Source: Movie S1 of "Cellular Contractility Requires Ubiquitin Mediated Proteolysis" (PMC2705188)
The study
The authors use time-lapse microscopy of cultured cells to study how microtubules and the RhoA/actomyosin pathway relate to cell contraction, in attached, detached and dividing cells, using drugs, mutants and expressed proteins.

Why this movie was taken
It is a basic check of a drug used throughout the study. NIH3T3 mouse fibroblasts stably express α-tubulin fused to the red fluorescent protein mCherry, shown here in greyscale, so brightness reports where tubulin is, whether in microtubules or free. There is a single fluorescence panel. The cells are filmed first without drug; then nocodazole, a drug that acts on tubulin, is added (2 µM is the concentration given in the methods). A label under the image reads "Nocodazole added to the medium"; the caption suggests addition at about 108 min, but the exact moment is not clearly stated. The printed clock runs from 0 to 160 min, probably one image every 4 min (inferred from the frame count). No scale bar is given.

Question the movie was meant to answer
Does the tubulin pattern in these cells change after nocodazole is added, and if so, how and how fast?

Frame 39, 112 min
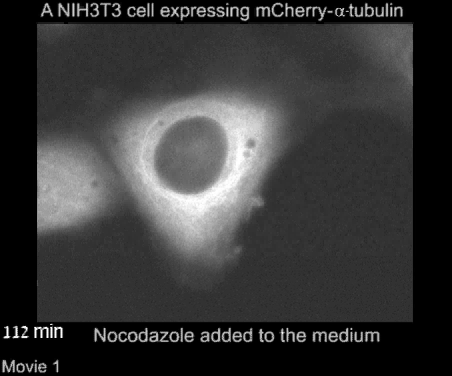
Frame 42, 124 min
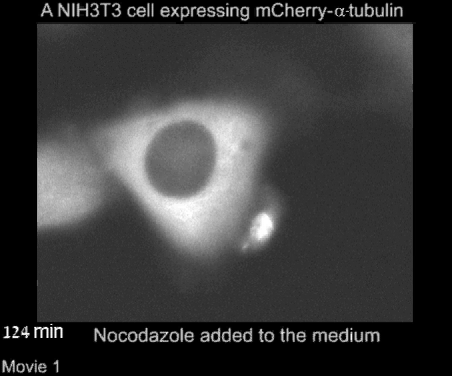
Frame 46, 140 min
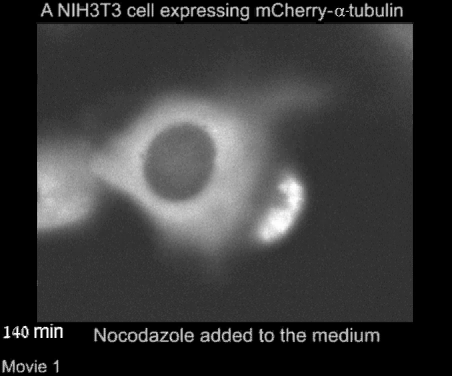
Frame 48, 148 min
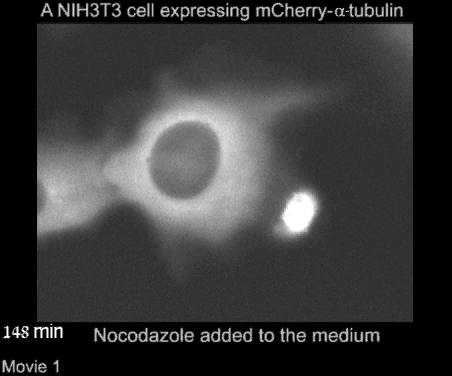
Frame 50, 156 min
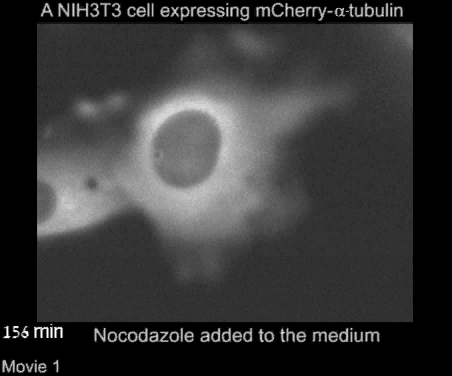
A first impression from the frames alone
A tubulin-bright edge mass gathers, opens into a crescent, recompacts and disperses after microtubule loss. Seen: ragged projections at 112-116 min become a bright fold at 120, a compact lump at 124-132, an inward-facing lobed crescent at 136-140, a compact lump at 148, and dim lobes then a sheet at 152-156. A dim gap separates the mass from the body, yet the mass outshines the perinuclear cytoplasm. The mass is sharp in the same plane as the nuclear rim while the cell margin is soft, so it probably stands tall on a thin sheet. Established: microtubule loss can release GEF-H1 and raise RhoA-driven contractility. Inference: this could be a blebbing rim with a slow contract-relax cycle of about 20 min, a folding dorsal ruffle or cup that closes, or organelle-free cytoplasm in which tubulin makes up an unusually large share of the volume. A tubulin-nocodazole aggregate is less likely because it disperses within 4 min. The lump looks saturated at 144-148 min, which limits intensity bookkeeping.

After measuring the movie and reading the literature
Cell edge heaps into a bright lobe
In one flat fibroblast whose microtubules had been dissolved by a drug, part of the edge gathered into a bright lobe for about half an hour and then vanished within 4 minutes, most likely a thick crumpled or ruffled piece of ordinary cell edge, although its cause was not tested.

What was not tested comes first. No vehicle addition, myosin or ROCK inhibition in flat cells, volume marker, z-stack or bleaching is available, so cause and continuity remain inference. What is seen is one bright mass in one cell of Movie S1, and similar lobes in one cell field of Movie S4B; two interphase cells in S6 show only dim lobes. That is 2 of 4 cells.

In S1, after the microtubules dissolve, ragged folds at 116 min become a bright fold at 120, a compact lump at 124-132, a crescent at 136-140 and a lump again at 148 min, then are nearly gone at 152. Area grows from 104 to about 1170 pixels. The mass is about as bright as the perinuclear cytoplasm at 120 min and at least 1.4 times brighter at 140-148. Clipping begins at 120-124 min and reaches 59% of the mass at 148. The nuclear edge keeps its sharpness through the disappearance, so defocus is unlikely. In 14 masked frames at or before drug addition the margin carries only thin, dimmer ruffles.

S4B adds phase contrast. Two hours after nocodazole, at least two successive lobes appear, at about 192-208 and 212-244 min. In 14 of 14 frames the tubulin-bright area is dark in phase with a bright halo, as a tall dense heap should be. That test chose the panel offset for best contrast, but the chosen offsets agree with the panel geometry to within about 3 pixels. Widefield light adds through depth, so height alone can make a lobe bright.

The best account is a piece of lamella crumpled or folded into a raised lobe and later re-spread (about 70%). RhoA-driven contraction is a plausible driver (about 50%), no more. Several results weigh against a strong claim: onset differs, about 10 min against about two hours; S6 is negative; ruffles predate the drug; the S4B lobe only matches the brightest part of the body; the left S4B lobe may belong to another cell; and the S1 cell total, unchanged at dispersal, falls 9% a frame later. The gap is dim but not dark, which does not prove a bridge. A 20-minute cycle is not supported.

The paper says interphase cells 'did not visibly contract', yet Fig 2B prints unlabelled bright lobes. Nearest in print, microtubule-depolymerizing drugs cause contraction and blebbing within minutes through GEF-H1/Rho/ROCK in endothelial cells (PMC7339229). Only the size, slowness and reversibility in attached fibroblasts is left as new, so interest is modest.

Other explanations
1) Ordinary ruffle/fold or macropinocytic cup not caused by the drug, about 25%. For: thin ruffles precede the drug in this cell and its neighbour; variable onset; no vehicle control. Against: none was compact or as bright in 14 masked frames. 2) Real tubulin enrichment by organelle exclusion, in addition to thickness, about 15%: no volume marker; thickness alone suffices. 3) Pressure-driven blebs: the dim lobes at 152-160 min could be these; the 30-min angular mass fits poorly with blebs expanding in about 30 s and retracting in about 2 min (PMC7339229), but 4-min sampling could merge many. 4) Separate fragment or debris, about 8%: for, the dim gap and the 9% fall at 156 min; against, it arises from folds, opens and recloses, and the total is unchanged when it vanishes. 5) Tubulin-drug aggregate, about 2%: it changes shape and disperses in 4 min, and S4B lobes have a phase counterpart. 6) Focus, display or decoding fault, about 2%: nuclear edge unchanged. 7) A regular 20-min cycle: not supported; one compact-open-compact sequence, 1 of 1, no repeat.

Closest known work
Nearest opened: PMC7339229 (passages): a microtubule-depolymerizing drug causes contraction and microtubule loss within 5 min and blebbing 2-10 min later through GEF-H1/Rho/ROCK/MLC2. Same trigger and, for S1, similar latency; differs in endothelial cells and in brief blebs instead of a 30-min lobe. PMC2705188 (opened, source): same cells, drug and movies; lobes are printed but not described. PMC2808253 (opened passages): nocodazole raises RhoA and ROCK-dependent blebbing in T cells. PMC4807848 (opened, keyword passages): bleb-like protrusions store excess surface; its references list shape oscillations of non-adhering fibroblasts and of cells and fragments. PMC7265309 (abstract opening only): local microtubule loss triggers RhoA/Lfc contractility and protrusion retraction in dendritic cells. PMC3549974 and PMC1366569 could not be opened: leads only. Left as new: only the large, slow, reversible form of the lobe in attached interphase NIH3T3 cells, in 2 cells.

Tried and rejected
Conservation of fluorescence: equal at 148 and 152 min, but -9% at 156 min with partial recovery; only suggestive. Gap signal as proof of a bridge: glare not separable. RhoA dependence from S6: the untransfected neighbour makes more lobes than the dnRhoA cell, but they are dim, the cells touch, n=1 each; not used. A 20-min cycle: one sequence. A single 70-min mass in S4B, which my first draft claimed: rejected, because the segmented centroid jumps between 208 and 212 min from (102,49) to (80,90), so these are at least two successive lobes. S4B pre-drug baseline: the search window is contaminated by the cell body in frames 60-76, so there is no usable pre-drug control in S4B. Pre-drug S1 peak search in fixed windows: contaminated, replaced by the body-masked one.

